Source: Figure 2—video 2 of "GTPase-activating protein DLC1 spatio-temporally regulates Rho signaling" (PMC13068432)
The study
The authors work with REF52 rat embryo fibroblasts and ask how DLC1, a GTPase-activating protein for Rho that binds focal adhesions and the plasma membrane, takes part in Rho signalling and cytoskeletal dynamics. They compare normal cells with a CRISPR/Cas9 DLC1 knockout line.

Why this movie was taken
It is part of the basic description of the knockout, following cells over hours after replating, starting during spreading. Left panel: control (wild-type) cell, labelled Ctrl. Right panel: DLC1 KO cell. Both express Lifeact-mCherry, a live F-actin marker, shown in inverted grey (darker means more signal). The paper gives one image every 15 min for 10 h, and the printed clock (h:min) runs from 00:00 to 10:00; the caption instead says 15 h. The caption also mentions colour-coded edge dynamics, which are not visible in the two frames checked. At this interval, fast lamellipodial movements are not resolved. Scale bar 20 µm.

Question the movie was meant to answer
How do F-actin organisation, cell shape and cell position change over the hours after replating, and do they differ between control and DLC1 KO cells?

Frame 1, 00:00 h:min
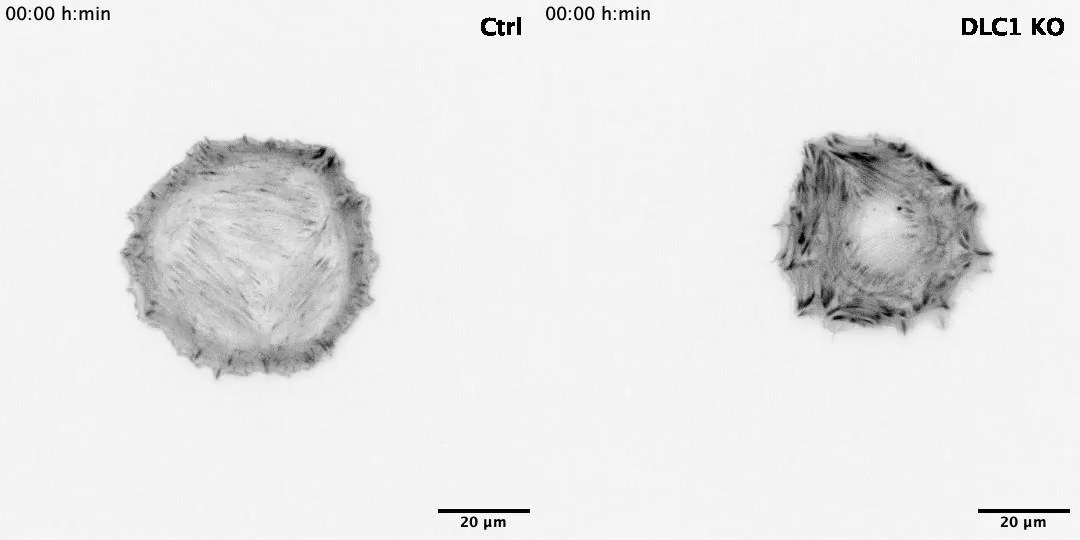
These two REF52 fibroblasts are still spreading after replating, a stage when they must push their edge outward while building the contractile machinery that grips the substrate. Actin polymerisation, typically driven by Rac and Arp2/3, extends the margin. RhoA, acting through formins and ROCK, assembles myosin-bearing stress fibres anchored at focal adhesions. DLC1 speeds GTP hydrolysis on Rho and so switches it off, partly at those adhesions. Losing it would be expected to leave Rho signalling higher or less confined, and the movie asks how this alters F-actin, shape and position over hours.

Lifeact shows the control cell spread nearly evenly, about 55 µm across and not yet polarised. A continuous actin-rich rim with short radial bundles surrounds thin stress fibres that run in several directions, so no single axis of tension dominates yet. The knockout cell is smaller, roughly 45 µm, and angular. Thick, short bundles crowd its periphery, its edge curves inward between pointed, probably adhesion-anchored corners, and its centre holds little bundled actin.

That pattern fits stronger peripheral contractility, but Lifeact reports neither Rho activity nor force. With one cell per genotype, a different stage of spreading or ordinary cell-to-cell variation could explain it equally well.

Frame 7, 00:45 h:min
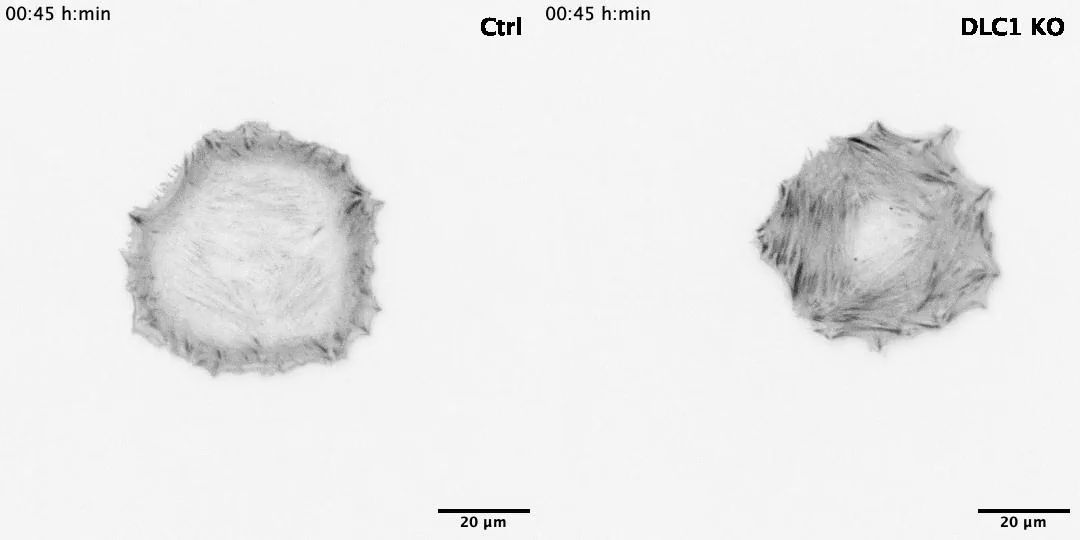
The knockout cell is still spreading, while the control has nearly stopped gaining area and is reshaping its edge. The knockout gains about 17% in area, against about 5% for the control, and most of its widening, from about 47 to 53 µm, comes by 30 min. Its margin advances as actin-rich points with concave edges between them, probably because new adhesions hold the points while contractile bundles pull the spans inward. Some thick bundles end up farther inside the cell, and the left side now carries a parallel array. One former corner pulls back, leaving thin, retraction-fibre-like strands, so protrusion and retraction coexist.

The control stays near 56 µm. One flank flattens and withdraws, also leaving fine strands, while other edges sharpen into points, perhaps the first break in its symmetry. Its central fibres become fainter: Lifeact falls by nearly half in the centre but only by about a fifth at the rim. The knockout, which brightens at 00:15 before dimming, loses signal about equally in both zones. Bleaching alone therefore does not explain the control's change, which probably includes loss of central bundles or a shift in focus there.

The knockout's continued spreading strengthens the earlier caveat that part of the initial size difference reflected spreading stage. Loss of DLC1 has not blocked spreading here.

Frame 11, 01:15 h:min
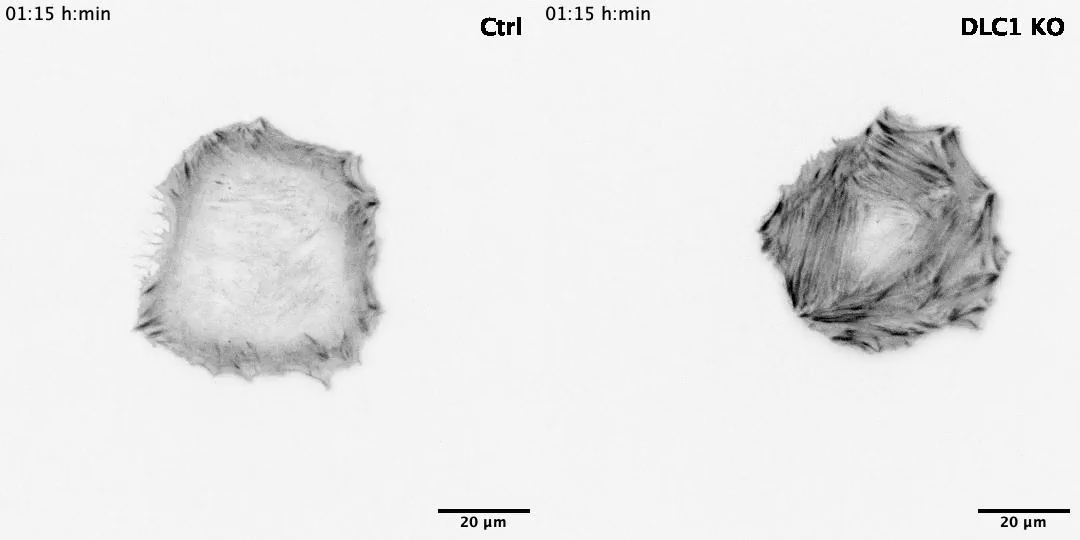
The knockout cell is linking its scattered peripheral bundles into a contractile network, probably as Rho-driven actin assembly and myosin II align and merge filaments between adhesions. Long parallel stress fibres now flank the bundle-poor centre on several sides. Two arrays converge on one sharp corner, as expected if an adhesion there is carrying load. Spreading has slowed, the outline reaching about 55 µm with small gains at a few points. Lifeact strengthens across this cell at both 01:00 and 01:15, so progressive bleaching cannot explain its signal over this interval, although focus could contribute.

The control cell is breaking symmetry by retraction. It loses a corner by 01:00, and the flank there withdraws about 6 µm, leaving retraction fibres, while a neighbouring corner holds and gathers actin. The opposite side barely moves, so this is not yet migration. Its central fibres stay thin and become less regularly aligned, while those of the knockout become more so. The difference in F-actin organisation is therefore widening although the two cells are now similar in width. That makes spread size alone a weaker explanation, but cell-to-cell variation remains possible.

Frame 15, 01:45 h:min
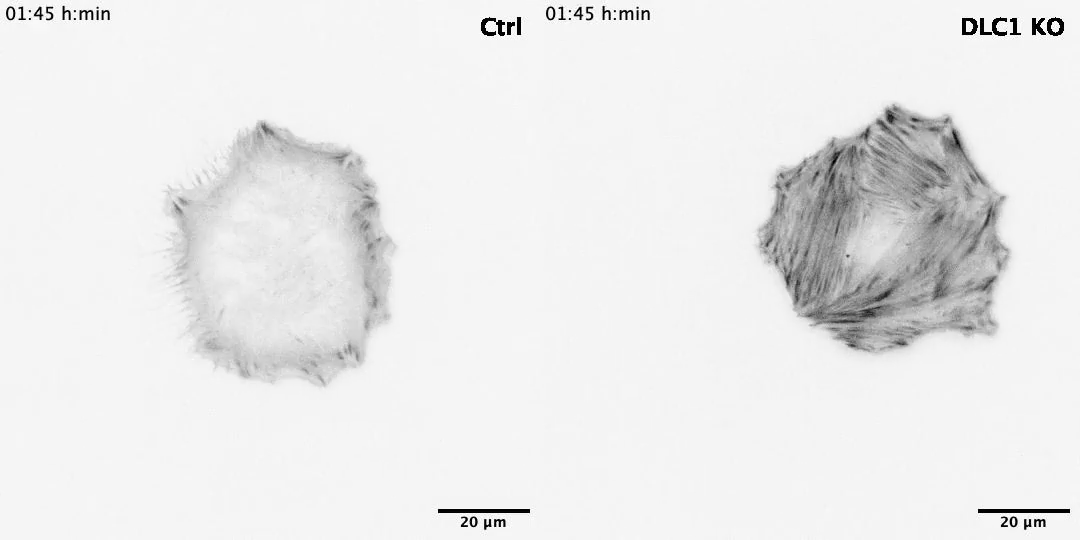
The control cell is turning its one-sided retraction into an early front-rear asymmetry. The corner that held at 01:15 lets go, withdrawing about 4 µm by 01:30 and roughly 8 µm more by 01:45, probably as its adhesions lose to myosin pull. Retraction fibres mark that whole side. The adjacent flank caves in beside a newly sharpened, actin-rich point, where adhesion probably persists. The opposite edge, nearly static before, now advances about 3 µm as a faint, sheet-like protrusion. The cell body is beginning to shift that way, though persistent migration is not yet shown. Its central fibres almost disappear while short bundles at the rim stay sharp. Uniform dimming would spare their alignment, so disassembly, or a centre lifted out of focus, fits better.

The knockout cell holds its position while consolidating its stress fibres. Its arrays stay anchored at the same sharp corner and look longer and more parallel, while short peripheral bundles become less prominent. One flank fills outward by a few micrometres, so this strongly bundled cell can still protrude. Stable, multidirectional anchorage could be delaying polarisation, but one cell cannot establish that.

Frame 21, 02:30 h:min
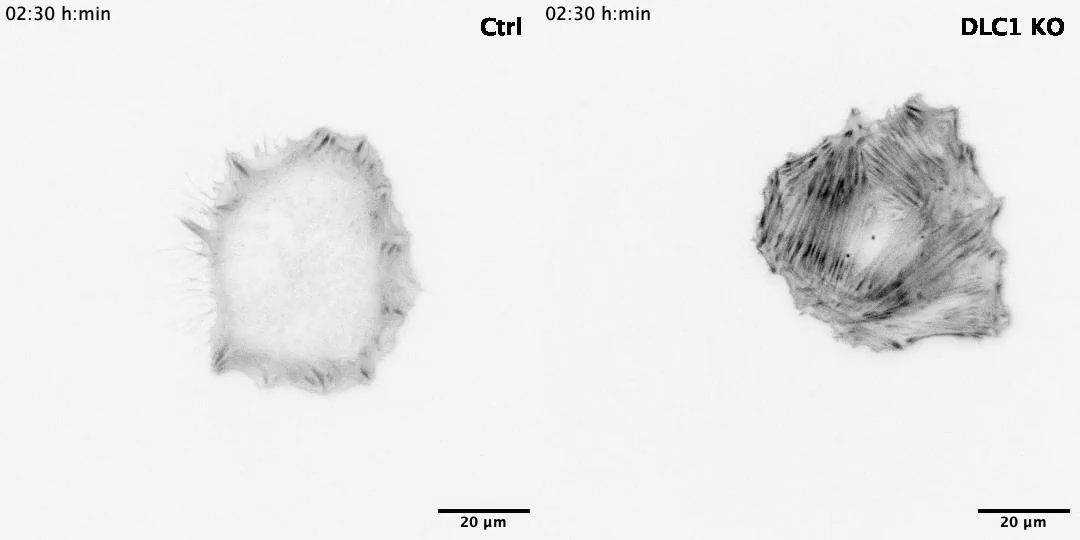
The control cell is starting to translocate as protrusion and retraction become coupled on opposite sides. The leading margin advances steadily, about 6 µm in 45 min, as a faint, probably Arp2/3-built sheet dotted with short bundles. The rear margin withdraws by a similar amount. One rear corner resists until 02:15, then collapses to a thin strand by 02:30 as the body pulls away, suggesting that its remaining adhesion is failing under tension. The cell centre shifts about 5 µm, although persistence is still unproven.

The knockout cell remodels its anchorage without obvious net displacement. By 02:00 a thin sheet extends past the sharp corner where two arrays had converged, and the arrays separate; their fibres later end inside the margin, so my earlier suggestion of stable anchorage there was too strong. The parallel array gains thick, aligned ends, probably at maturing adhesions, though adhesions are unlabelled. A small protrusion also appears between two arrays by 02:30. Its edge is therefore active, but its protrusions remain dispersed rather than paired with a retreating rear.

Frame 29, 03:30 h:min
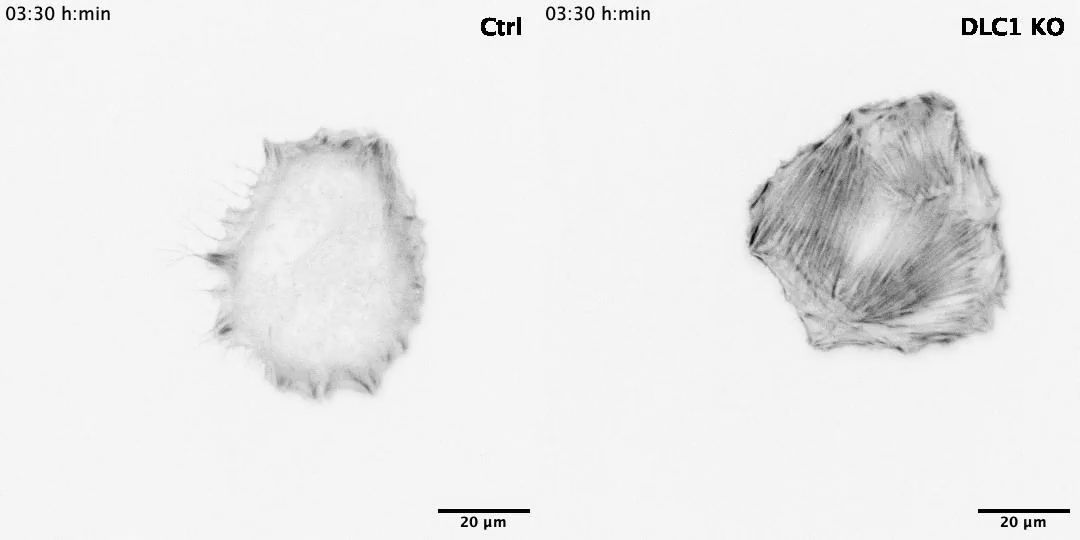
The control cell keeps shedding its rear, but its front no longer keeps pace. The strand left by the failing rear corner is gone by 02:45, as expected if that adhesion released. By 03:00 both remaining rear corners have been cut back, by about 8 and 5 µm. The rear becomes oblique flanks trailing retraction fibres. Two actin-rich points now stand out between the flanks, one appearing at 02:45 where no bundle stood before and one by 03:00. They probably mark attachments newly taking load as the old corners fail, though adhesions are unlabelled. The leading margin gains about 4 µm along one shoulder but little at its former tip, and the cell centre slows from about 7 to 4 µm/h.

The knockout cell stays in place, adding a little area until 03:00, as it gathers its stress fibres into larger domains. Two arrays now meet in a V inside the cell. Edge notches fill by 03:00, a new sharp corner anchors bundled margins, and another corner rounds off by 03:15. The thick fibre ends I attributed to maturing adhesions thin and fade, so stable maturation looks less likely there; overall Lifeact dimming may contribute. Turnover continues without committing this cell to one direction.

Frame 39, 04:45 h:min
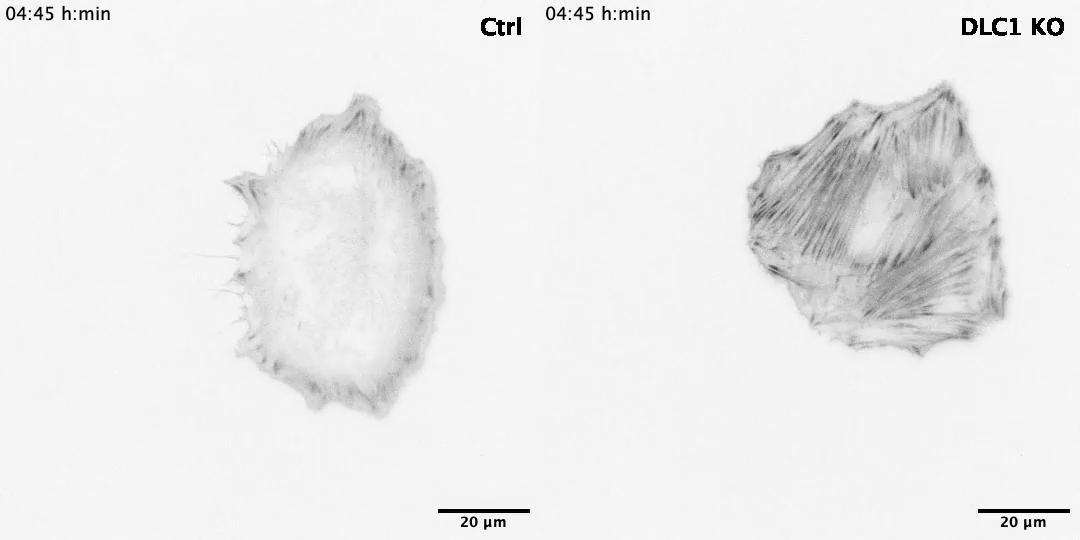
The control cell regains some front advance but spreads sideways more, broadening across its direction of travel and recovering about 11% in area. Its leading margin gains about 4 µm, mostly by 04:00, and becomes a smoother convex edge. One lateral end then draws into a point about 8 µm farther out, while the opposite end extends about 4 µm. At the rear, one attachment stretches into a taper by 04:00, then yields to a thin strand by 04:45. A neighbouring point gathers actin, probably as an adhesion there takes up load. Faint central fibres reappear by 04:30, now parallel to the line between the lateral ends, as expected if tension between those ends aligns new bundles.

The knockout cell stays in place while partly dismantling its V. By 04:15 the arrays separate where they met. The left array's inner ends stop short of a bundle-poor region, and the bowed cable bordering that region fades as the edge there fills outward, possibly because locally reduced tension permits protrusion. A rounded corner sharpens by 04:00, and new points form elsewhere. Lifeact dims overall, but the shifted fibre ends indicate real remodelling. Loss of DLC1 has therefore not frozen this cell's stress fibres.

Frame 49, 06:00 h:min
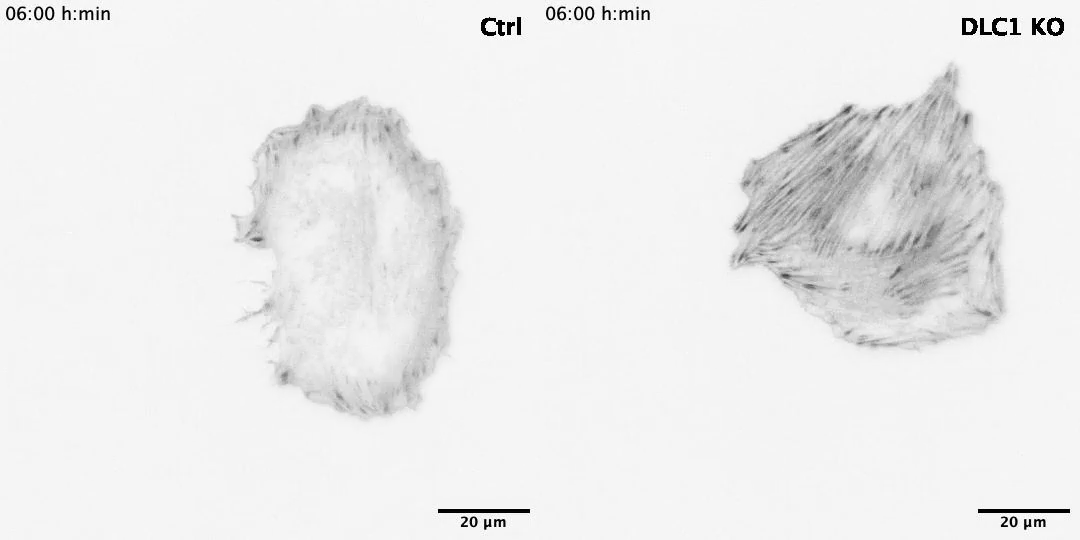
The control cell keeps translocating by coupled protrusion and retraction, but more slowly. Its leading margin advances about 4 µm at a fairly steady pace, while the mid-rear withdraws roughly 7 µm, yet its centre moves only about 2 µm/h. The actin-rich rear corner, which I thought was taking up load, shrinks away by 05:30; a point beside it persists and gathers actin, probably as anchorage passes to another adhesion. The rear between attachments caves in, leaving strands, while both lateral ends become blunter and one rear shoulder fills outward. The faint fibres along the cell's long axis, across its direction of travel, become clearer by 05:30 although the centre is no brighter, so they are probably newly bundled.

The knockout cell begins to gain a common axis without leaving its place. Two opposite corners extend by about 15 min after 05:00, stretching the span between them from about 55 to 64 µm. The upper array's thick inner ends dissolve by 05:30, and longer fibres align with the left array, probably as tension between the corners favours that orientation. The lower fan shortens and thins. Stress-fibre domains therefore reorganise, but elongation is not yet paired with net displacement.

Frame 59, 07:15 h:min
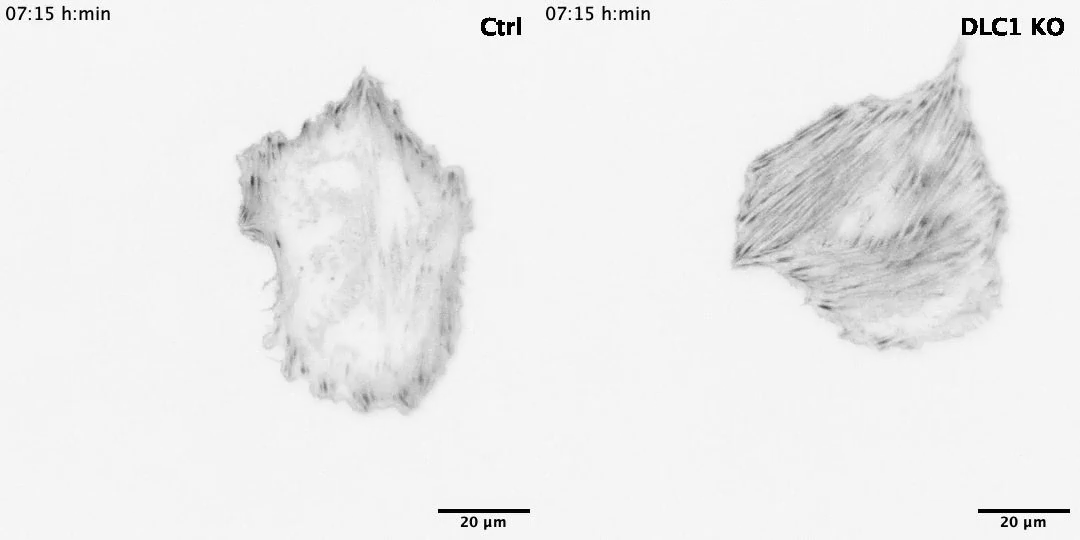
The control cell loses its front-rear coupling and becomes multipolar. One lateral end draws out about 6 µm into a point where short bundles converge, and faint long-axis fibres now run toward it, as expected if tension is focusing there. The persistent rear point joins the shoulder beside it as a lobe, which advances about 4 µm and fills with thick bundles, so this former anchorage now supports protrusion. The leading shoulder also gains about 4 µm, while the remaining rear edge withdraws little. Area therefore grows by about 6% while the cell centre hardly moves. Actin puncta cluster at that shoulder at 06:30 and vanish by 07:00; they could be podosome-like or membrane-uptake structures, but Lifeact cannot identify them.

The knockout cell strengthens its common axis in place. Its opposite corners reach about 69 µm apart as one tip tapers, and longer, more parallel fibres converge on the other. The intervening edge straightens, while the lower corner loses its bundled border and rounds off, probably as anchorage there weakens.

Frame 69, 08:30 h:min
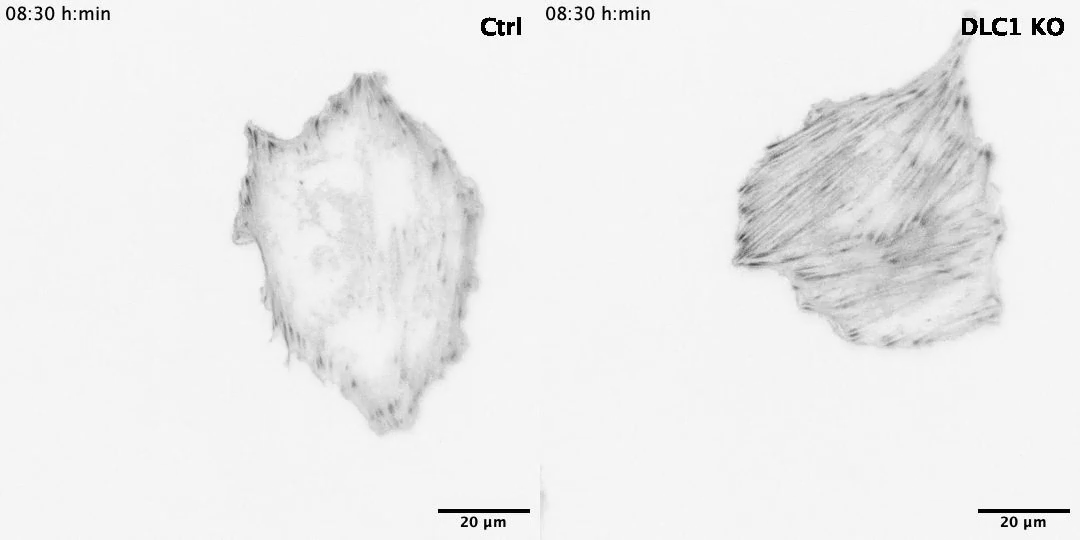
The control cell resolves its multipolar shape into a longer, tapered one instead of restoring its earlier front and rear. One lateral end draws out about 5 µm, mostly by 08:00, while the flanks beside it are cut back. Short bundles there align with the long axis and leave retraction fibres, as expected if tension now runs end to end. The rear lobe thins its thick bundles by 07:30 and sharpens into a corner with a concave, actin-rich border. The former leading edge still fills outward by 2–3 µm, so protrusion persists without strong rear withdrawal.

The knockout cell remains in place, stretching its corner-to-corner span from about 68 to 75 µm as one thin tip lengthens. Its opposite corner holds and gathers actin by 08:15. Beneath the main array, fibres extend across the formerly bundle-poor lower lobe, whose rounded edge becomes angular and bundled. The weakened anchorage I proposed there was therefore temporary at most. Contractile reinforcement seems to be spreading, probably through new adhesion sites, but along a second direction rather than one uniform axis.

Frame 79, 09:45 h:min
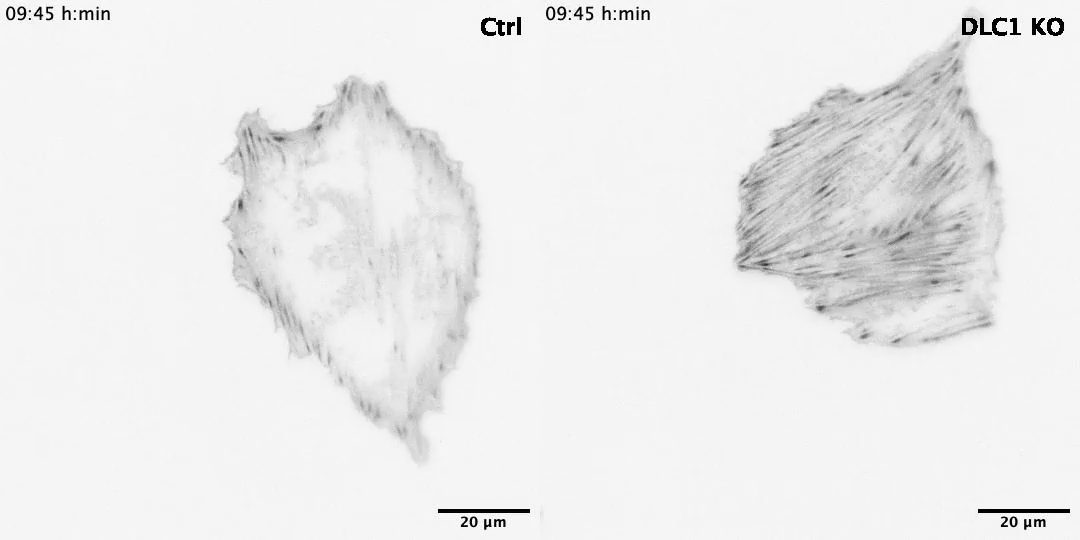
The control cell keeps stretching its tapered end while protrusion shifts to its old rear. That end reaches about 6 µm farther by 09:00, but only as a thin strand beyond narrowed flanks, so protrusion there probably outran adhesion; it is broader by 09:45. The former rear shoulder fills outward by 2–3 µm behind several actin-rich points, and short bundles strengthen along the flank below. The former leading edge stalls, so front-rear polarity has weakened and translocation has not resumed.

The knockout cell stays anchored as its two fibre directions converge on one holding corner. The corner's tip moves less than 1 µm, but a dense Lifeact focus behind it brightens until 09:30 and creeps about 2–3 µm inward. A second focus, at a point lower on the same flank, also slides inward by nearly 3 µm from 08:45 and gains actin. Both fit adhesions that recruit actin under load yet slip toward the pulling fibres, although adhesions are unlabelled; the margin between them withdraws by no more than about 2 µm. Fibres reaching across the cell from the corner look denser by 09:45. The opposite edge loses its notches by 09:15, becoming a smooth, faint margin outside the bundles. Edge turnover therefore continues around a persistent, multidirectional stress-fibre network, although one cell cannot show that DLC1 loss causes this.

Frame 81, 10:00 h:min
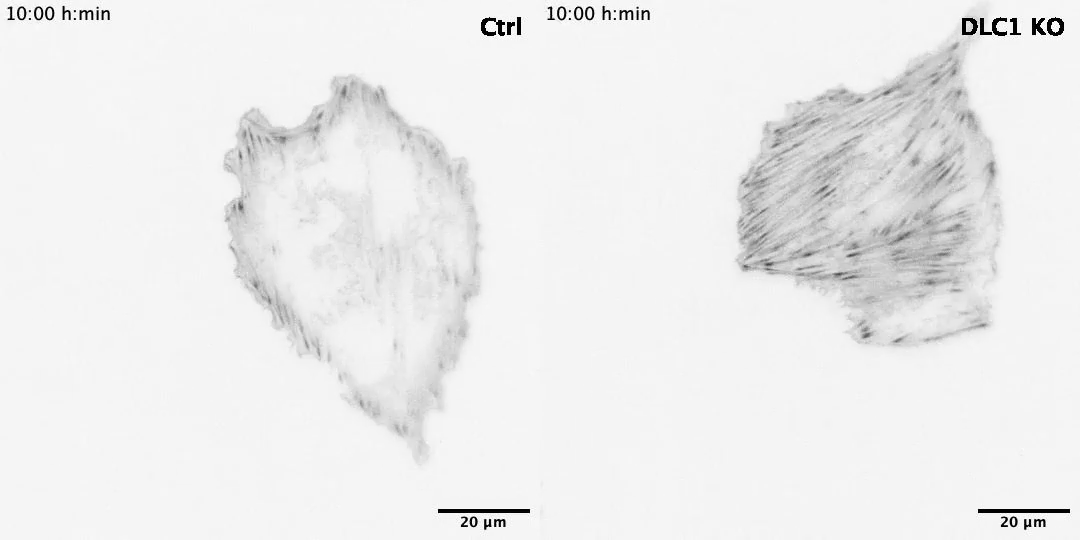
The knockout cell lets go of one attachment while keeping its main anchor. At 09:45 the lower actin focus, after sliding another 1.3 µm inward since 09:30, still held a long fibre at the point between the holding corner and the lower lobe. By 10:00 both have gone. The point is cut back about 8 µm along the fibre's line, the surrounding margin by about 5 µm, leaving fine retraction strands. Probably a slipping adhesion failed under myosin tension, and the fibre disassembled or recoiled once unloaded; reduced adhesion strength could do the same. The lobe's own tip and the holding corner stay put, but the dense focus behind that corner has weakened, so the main anchor may be unloading too. The main arrays keep their directions. On the opposite upper flank, a faint sheet advances about 3 µm beyond the bundle ends, and the long tip broadens and reaches the limit of the field. Protrusion and release still coexist without the cell body changing place.

The control cell only trims its edge: several projections along its former rear flank shorten and bundles there weaken, while its tapered shape persists. The two cells thus end with clearly different stress-fibre content, though one cell each cannot assign this to DLC1.

